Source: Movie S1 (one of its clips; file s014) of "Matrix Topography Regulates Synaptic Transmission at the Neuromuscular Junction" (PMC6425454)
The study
The authors grow mouse skeletal myotubes, from primary myoblasts or the C2C12 line, on Matrigel-coated poly(urethane acrylate) that is flat or carries grooves 200 or 1600 nm wide. Mouse cortical neural stem cells, grown as neurospheres, are placed on the myotubes and co-cultured for about 7 days; control cultures have no neural stem cells. The authors ask how the substrate affects the nerve-muscle interface.

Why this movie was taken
It belongs to a contraction test in which cultures receive glutamate (an excitatory neurotransmitter) or curare (a blocker of acetylcholine receptors). Single-panel view by inverted light microscope with a colour camera; there is no fluorescent marker, and colours report no molecule. Recorded at 30 frames per second; the printed clock runs for about 1 min. No scale bar. Cell source, groove width, drug, time of addition and presence of neural cells are not known for this clip.

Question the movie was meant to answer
Do the myotubes move, where in the field, and does any movement change during the recording?

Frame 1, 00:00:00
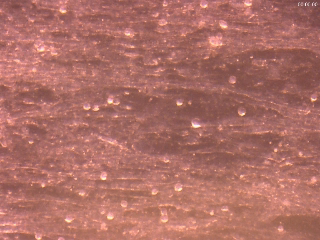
The culture is a dense sheet of skeletal muscle cells, in which mononucleate myoblasts have presumably fused into long, multinucleate myotubes. The cells run largely along one shared axis, visible as parallel streaks and ridges, with a few strands crossing obliquely. That order would fit guidance by grooves, but crowded myotubes also align locally on flat substrates, so it does not identify the surface. The round, refractile bodies scattered over the sheet are probably loosely attached, unfused or dying cells; without a marker they cannot be called neural.

In muscle generally, acetylcholine from a motor axon opens receptors on the myotube and depolarises its membrane. The voltage sensor then triggers calcium release from the sarcoplasmic reticulum, and actomyosin shortens the cell. Glutamate should act upstream, by exciting neurons that drive the muscle, whereas curare blocks the muscle's acetylcholine receptors. Cultured myotubes can also twitch spontaneously, so movement alone would not prove innervation.

A single frame cannot tell resting from contracting myotubes. The sheet looks continuous and attached, with no obvious large-scale detachment, so it is a plausible starting state. Active shortening should tug repeatedly along the fibre axis and carry attached round cells with it, whereas loose cells would drift independently.

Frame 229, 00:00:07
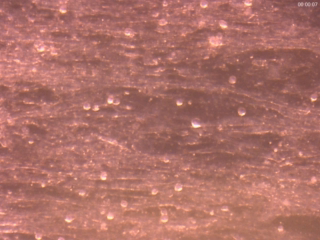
The myotube sheet shows no visible shortening over these first seven seconds. The long ridges, the oblique strands and the round cells on top keep the same positions relative to one another, and the slight differences in fine texture are no larger than image-quality changes. This argues against a sustained contracture, which would hold the fibres shortened and drag their neighbours along the shared axis. It does not exclude twitches: a single skeletal twitch generally lasts a fraction of a second, so it could rise and relax between the moments compared here, which are more than a second apart.

The round cells do not drift either, so most are probably resting on or adhering to the sheet, with little flow in the medium. The stillness could reflect unstimulated muscle, absent or immature innervation, blocked receptors or weak contractile machinery; nothing yet separates these. This interval therefore serves as a provisional quiet reference for later movement.

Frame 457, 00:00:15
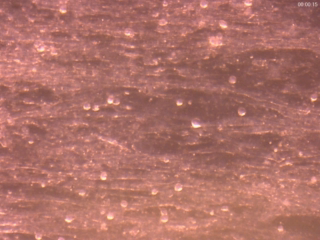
The myotube sheet still shows no visible shortening, so the quiet period now extends to about 15 seconds. The parallel ridges, the oblique strand and the round cells beside it keep their spacing, and the small differences in texture are no greater than image flicker. Because the sheet is mechanically continuous, even one strongly shortening myotube should displace its neighbours or the cells resting on it, and none are displaced here.

Sustained or tetanic contraction, in which repeated calcium release keeps the crossbridges cycling, is therefore unlikely at a visible scale. Frequent, strong twitching also becomes less likely, since a shortened state would probably have been caught by now, but rare brief twitches could still fall between the moments compared. Movements too small to resolve also remain possible. The stillness alone does not indicate curare, since uninnervated or unstimulated myotubes could look the same.

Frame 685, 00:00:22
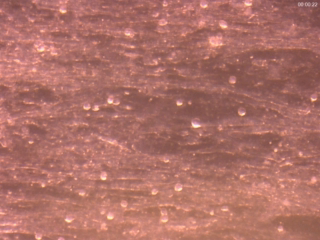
The myotube sheet stays mechanically quiet, extending the period without visible contraction to about 22 seconds. The ridges, the oblique strand and the clustered round cells keep their spacing, with only flicker-sized changes in texture. No group of fibres shortens and recoils, so there is no sign of a locally active patch, although brief or very small twitches could still be missed.

The round cells also give no sign of a fluid disturbance. Pipetting a drug into the dish would probably stir the medium and rock or sweep away loosely held cells, yet these stay put. An addition during this interval is therefore not evident, though a gentle or distant one, or one made before recording, remains possible. If glutamate is already present, it is not producing visible contraction here; if curare is present, the stillness would fit, but so would muscle that simply receives no effective excitation.

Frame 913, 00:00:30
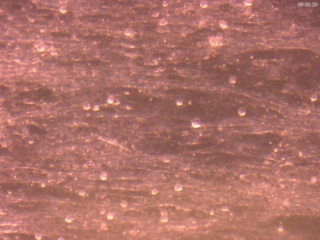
The myotube sheet remains without visible contraction to 30 seconds, about halfway through the recording. The oblique strands, the neighbouring ridges and the round cells lying between them keep their spacing, and the faint texture differences do not exceed flicker. The sheet also shows no slow creep, so its resting tension and its attachment to the substrate appear stable over this half minute.

The quiet covers muscle-driven as well as nerve-driven activity, at least at a visible scale. In cultured muscle generally, curare stops contractions that depend on acetylcholine receptors, but it need not stop twitches that arise from the myotube's own membrane or calcium stores. The half minute therefore serves best as a baseline: either these myotubes have little activity of their own and no effective nerve drive, or a blocker is already present, or they contract too weakly or briefly to be caught.

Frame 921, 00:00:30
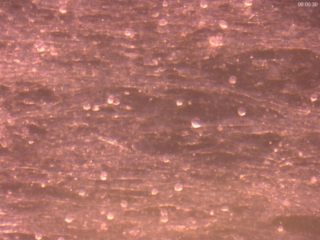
The myotube sheet shows no visible contraction between these two moments, which fall within the same clock second. The long ridges, the kinked strand among the small round cells and the round cells themselves keep their spacing. The one change is that the light on the whole field begins to fall, by about one per cent, while every fibre stays in place.

The dimming is therefore not a change in the muscle. Something may be starting to come between the lamp and the dish, possibly a hand or pipette, but nothing identifies it and it could be a lamp change. If one moment had caught fibres near peak shortening and the other relaxed, the ridges and attached cells should be offset along the fibre axis, and they are not. The muscle is probably at rest, though less than a second of quiet adds little by itself.

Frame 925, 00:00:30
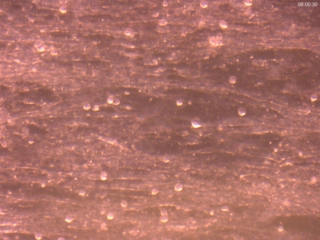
This moment adds nothing about the muscle, because the clip repeats the previous picture here instead of showing a new one. The clip holds only about three different pictures per second, so the matching positions of the round cells, the oblique strand and the ridges are not a separate test of rest.

The limit matters for the biology. A single skeletal twitch generally lasts a fraction of a second, so it can rise and relax between two successive pictures, and closely spaced frames do not shorten that gap. What can still be judged is a displacement that is held, or a rhythm repeated often enough to be sampled many times. On both counts the myotubes have so far been quiet.

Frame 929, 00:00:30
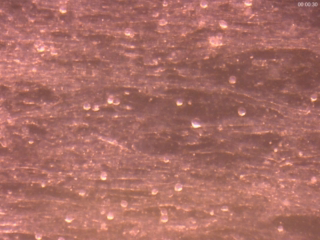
The myotube sheet still shows no visible contraction in this next picture. The kinked strand, the ridges beside it and the attached round cells keep their spacing along the fibre axis, so neither whole-sheet shortening nor a local pull between neighbouring myotubes is evident. Meanwhile the field keeps dimming, now by about two per cent.

A fall in light without any displacement points to something above the culture and not to the muscle. An approaching hand or pipette is the likely reading in a drug test, but no instrument is visible. The medium has not been stirred yet, since the loose cells keep their places. The myotubes probably remain at rest, with infrequent or very small twitches still possible.

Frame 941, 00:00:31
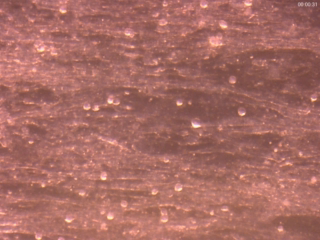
The myotube sheet stays at rest as the clock passes from 30 to 31 seconds. The short oblique strand, the ridges running along the fibre axis below it and the round cells resting between them all keep their spacing, while the light over the field falls further, by nearly four per cent.

If these myotubes were firing in a fast train, calcium would probably not be fully cleared between twitches and some shortening would persist, so repetitive firing strong enough to move the sheet is unlikely here. A lone brief twitch, or force too small to stretch the surrounding cells, could still go unseen. The steady dimming is probably a shadow from handling above the dish; neither the muscle nor the loose cells have reacted to anything yet.

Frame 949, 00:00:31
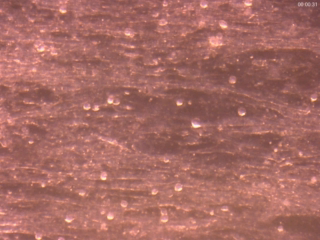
The myotube sheet stays at rest within this clock second. The short oblique strand, the long ridges below it and the round cells beside them keep their spacing both along and across the fibre axis. Shortening myotubes would also be expected to thicken, because their volume is nearly constant, and no ridge visibly widens or pushes its neighbours aside.

The field is now more than four per cent dimmer than before, and the loss is levelling off, as if whatever shades the dish has come to a stop. The loose cells have not been stirred, so no fluid disturbance has reached the sheet. The crossbridges are probably generating too little force to move the tissue; isolated brief twitches or shortening below the visible scale remain possible.

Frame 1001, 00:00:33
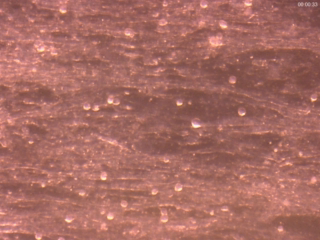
The myotube sheet stays at rest from 31 to 33 seconds, but the medium above it is probably disturbed as the interval ends. The ridges and the oblique strand keep their spacing throughout, and the shading of the field holds near five per cent. At about 33 seconds a small loose round body beside the long curved strand, which had stayed there since the start, leaves its place, while the larger round cells around it do not move.

A body lifted off while the sheet stays put points to fluid flow and not to a pulling fibre. With the shadow, this is what adding a solution would look like, although neither a pipette nor a drug is seen. The muscle has not responded: no fibre is offset along the fibre axis.

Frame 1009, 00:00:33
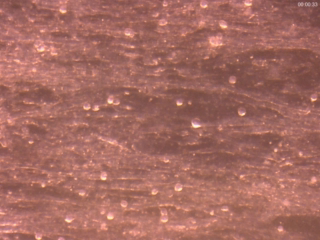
The myotube sheet still holds its position, while loose material on top of it is being moved. The small round body beside the curved strand is gone, and another small body at the edge of the field has disappeared too. The row of four round cells, the oblique strand below it and the ridges around the darker hollow keep their spacing along the fibre axis, so the flow is too gentle to shift attached cells.

The muscle's stillness through this disturbance is informative. Shear on the sheet, or a knock to the dish, should displace tissue at once and over a wide area, and neither is seen. The field remains about five per cent dimmer, so the handling is probably still under way. The crossbridges are probably not yet producing visible force.

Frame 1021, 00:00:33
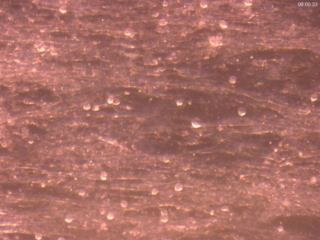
The first muscle movement probably begins here, at about 34 seconds. Around the kinked ridge, beyond the smoother patch, fibres have started to slide along their shared axis. The shift is only about a hundredth of a round cell's width on average, but it exceeds anything seen in that region during the quiet half minute. The large round cell and the rest of the sheet do not move.

The flow has meanwhile set down a small round body on the curved strand, more than one cell's width from where the missing one lay, so it is probably the same body. The light is starting to recover. Movement confined to one group of fibres and directed along their axis fits local shortening, although a passive push by the incoming fluid cannot yet be excluded.

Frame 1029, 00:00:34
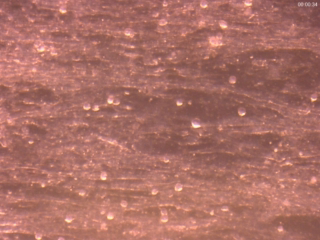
The myotubes around the kinked ridge now shift clearly along the fibre axis, away from the smoother patch, within about a third of a second. A second group, in the speckled area at the far opposite end of the field, starts moving the other way along the same axis. The sheet between the two groups, with the short oblique strand, hardly moves.

Two separate patches moving in opposite directions rule out a shift of the stage, which would carry everything together. Flow over the sheet would also be expected to push both the same way. Local shortening explains it more simply: each patch is probably drawn toward contracting fibres near or beyond its edge of the field. The light is nearly back, and the movement follows the disturbed medium by less than a second, so a response to what was added is likely but not proven.

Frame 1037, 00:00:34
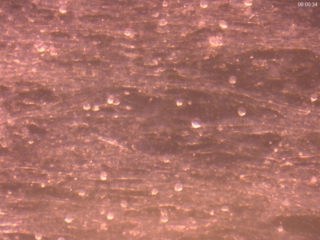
The contracting patch keeps drawing in, and it does not recoil. The fibres around the kinked ridge move a little farther along the axis, and the speckled patch at the opposite end also continues in its own direction. A fast twitch would already be relaxing about a third of a second after its onset, so this looks more like a held shortening with slowed or absent relaxation.

In muscle generally, shortening is held when calcium stays raised, either through firing too fast for the sarcoplasmic reticulum to clear it or through a lasting depolarisation. Calcium is not measured here, so the choice is open. The light is back within about one per cent of its earlier level, which suggests that the handling is ending while the muscle response goes on.

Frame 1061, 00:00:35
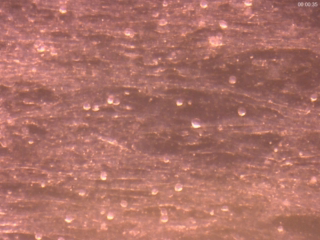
The myotubes around the kinked ridge approach a shortened plateau by 35 seconds. The patch has moved on average by about a twentieth of a round cell's width, and its most mobile fibres by about a tenth. They also spread: fibres on one side of the patch shift slightly one way across the axis and those on the other side the opposite way, as would be expected if shortening cells thicken at nearly constant volume.

The rise is uneven. One bundle steps forward, slips back a little and steps forward again, and separate stretches along its length do so together, which hints at pulses on top of the held pull. The speckled patch at the far end has nearly stopped advancing. The smoother patch and its large round cell stay almost still, so the force is local and does not reach across the whole sheet.

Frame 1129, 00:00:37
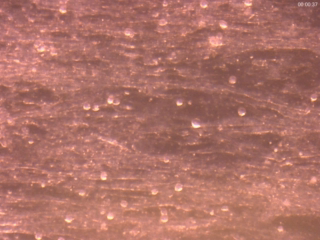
The contraction persists from 35 to 37 seconds, and a third, smaller group joins it. Near 36 seconds the fibres below the short oblique strand shift along the axis toward the first patch, by a few hundredths of a round cell's width. The later start suggests that they were recruited or dragged after the main pull, not pushed by the initial disturbance.

The first patch keeps its shortened position and still jerks back and forth by a small fraction of that shift. Widely separated stretches of the same fibres move together, whereas they showed no shared movement during the first half minute. Sustained tension with small pulses on top would fit repeated firing with incomplete relaxation between twitches. Light has returned to normal, so the held displacement is not part of the shadow.

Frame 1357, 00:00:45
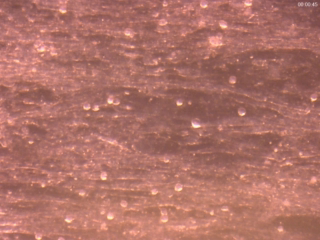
The myotubes around the kinked ridge stay shortened from 37 to 45 seconds and beat on top of that tension. Stretches of the same fibres that lie several cell widths apart move back and forth together, each excursion a small fraction of the held shift. Neighbouring bundles are not in step, so each seems to be driven separately. The apparent rate is about one and a half beats per second, but with three pictures per second faster beating could look the same.

The opposite speckled patch holds its displacement without measurable beating. Much of the remaining sheet, including the smoother patch and its round cells, stays almost still. Rhythmic, axis-directed movement is hard to explain by a tilted dish or leftover flow, so at least the first patch is probably contracting actively. Its trigger could be nerve firing or the muscle's own membrane; nothing here separates them.

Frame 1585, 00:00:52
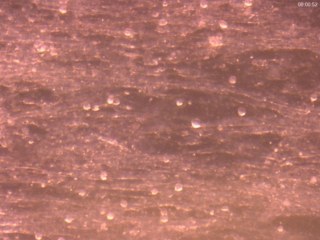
The myotubes around the kinked ridge remain shortened and keep beating from 45 to 52 seconds. The patch creeps very slightly farther along the axis, as does the speckled patch at the opposite end, so neither group is relaxing. The two pairs of round cells and the ridges around the darker hollows stay in place, because they lie over parts of the sheet that the contraction hardly reaches.

Holding tension for more than ten seconds while small beats continue means that the drive has not faded. In an innervated culture, excitation of the neurons could keep releasing acetylcholine; in muscle alone, a lasting depolarisation could do the same. Curare acting by itself would be expected to stop such contractions, not to start them. The change from quiet to active muscle therefore fits an excitatory addition such as glutamate better, without identifying it.

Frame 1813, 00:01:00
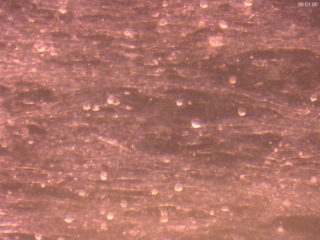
The recording ends with the muscle active and not as it began. From 52 to 60 seconds the fibres around the kinked ridge stay shifted along their axis and keep beating, with separate stretches of the same fibres closely in step. The speckled patch at the far end also keeps its displacement. Neither patch returns toward its resting position.

Over the full minute the order of events is clear: half a minute of quiet, a shadow, loose bodies moved by the medium, then local shortening within about a second, which is held with small beats. This suggests that something added to the dish excited the muscle. It does not show the route. Glutamate acting through neurons, direct stimulation of myotubes, or a mechanical or temperature effect of the new medium would need controls.

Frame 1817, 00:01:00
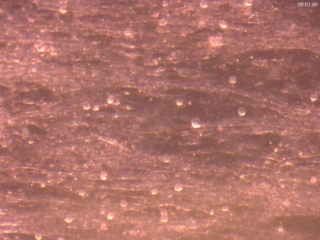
The myotubes around the kinked ridge are still held in their shortened position as the recording closes. This last moment shows the same muscle state as the one just before it, so it does not test for a further beat. The paired oblique strands beside the smoother patch and the thin strand running from the large round cell stay where they were, because the contraction is local.

The clip ends before any relaxation, so how long the response lasts is unknown. Adding curare next would show whether it depends on acetylcholine receptors: the beating should stop if neurons drive it and continue if the muscle's own membrane does. Medium alone, added in the same way, and cultures without neural cells would show whether the addition itself or a direct effect on muscle is enough.

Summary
In skeletal muscle, acetylcholine opens receptors on the myotube and depolarises it. The sarcoplasmic reticulum then releases calcium, and actomyosin shortens the cell. Glutamate should act upstream, by exciting any neurons that drive the muscle, whereas curare blocks the muscle's receptors. Here, presumed myotubes form a continuous sheet aligned mainly along one axis, with a few oblique strands and many attached round cells.

For the first 30 seconds the sheet neither shortens, beats nor creeps. From about 30.5 seconds the whole field dims by up to five per cent and recovers by about 35 seconds, probably a shadow from handling. At 33 to 34 seconds two small loose bodies are displaced, so the medium was probably disturbed. At about 34 seconds the myotubes around the kinked ridge shift along their axis, and a speckled patch at the opposite end moves the other way; a third, smaller group follows near 36 seconds. The first patch moves by about a tenth of a round cell's width at most, spreads sideways slightly, stays shortened to the end and beats on top of that tension. The smooth central patch and much of the remaining sheet hardly move. Something added to the dish probably excited the muscle, but calcium, force and nerve contact were not measured.

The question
The myotubes do move, in part of the field, and their movement changes during the recording. They are quiet until about 34 seconds. Then the patch around the kinked ridge contracts, most of the shift being complete within one to two seconds, and holds. Small back-and-forth movements, shared by separate stretches of the same fibres, continue to the end at an apparent 1.4 to 1.5 per second in two neighbouring bundles. The clip holds only about three different pictures per second, so the true beat could be faster, and isolated brief twitches in the quiet period could be missed.

The movie answers the question well for timing and place, but not for cause. The shadow and moved bodies suggest an addition at about 33 to 34 seconds. The onset of contraction fits glutamate better than curare: in spinal cord–myotube co-cultures, glutamate raised contraction frequency, tubocurarine stopped contraction, and adding medium alone briefly stopped it [PMC7599749]. A direct, mechanical or temperature effect cannot be excluded, and the clip cannot show that neurons were involved.

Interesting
1. The response is patchy. Two groups at opposite ends of the field are displaced in opposite directions while the middle stays put. Contracting fibres near or beyond each edge may pull the visible parts toward them, or only some myotubes may be innervated or mature. Confidence is high in the displacement, low in the reason. Staining the same field for βIII-tubulin, myosin and, with labelled bungarotoxin, acetylcholine receptors would test this.

2. Neighbouring bundles in the first patch beat at slightly different apparent rates and are not consistently in step. They may have separate nerve inputs or be pacing themselves. Confidence is moderate that the beating is real, low about the source. Faster imaging of calcium, before and after curare, would separate the two.

3. The second patch holds its shift without measurable beating. It could be in a steady contracture, or be stretched passively by fibres outside the view. Confidence is low. A wider field and a medium-only control would decide.

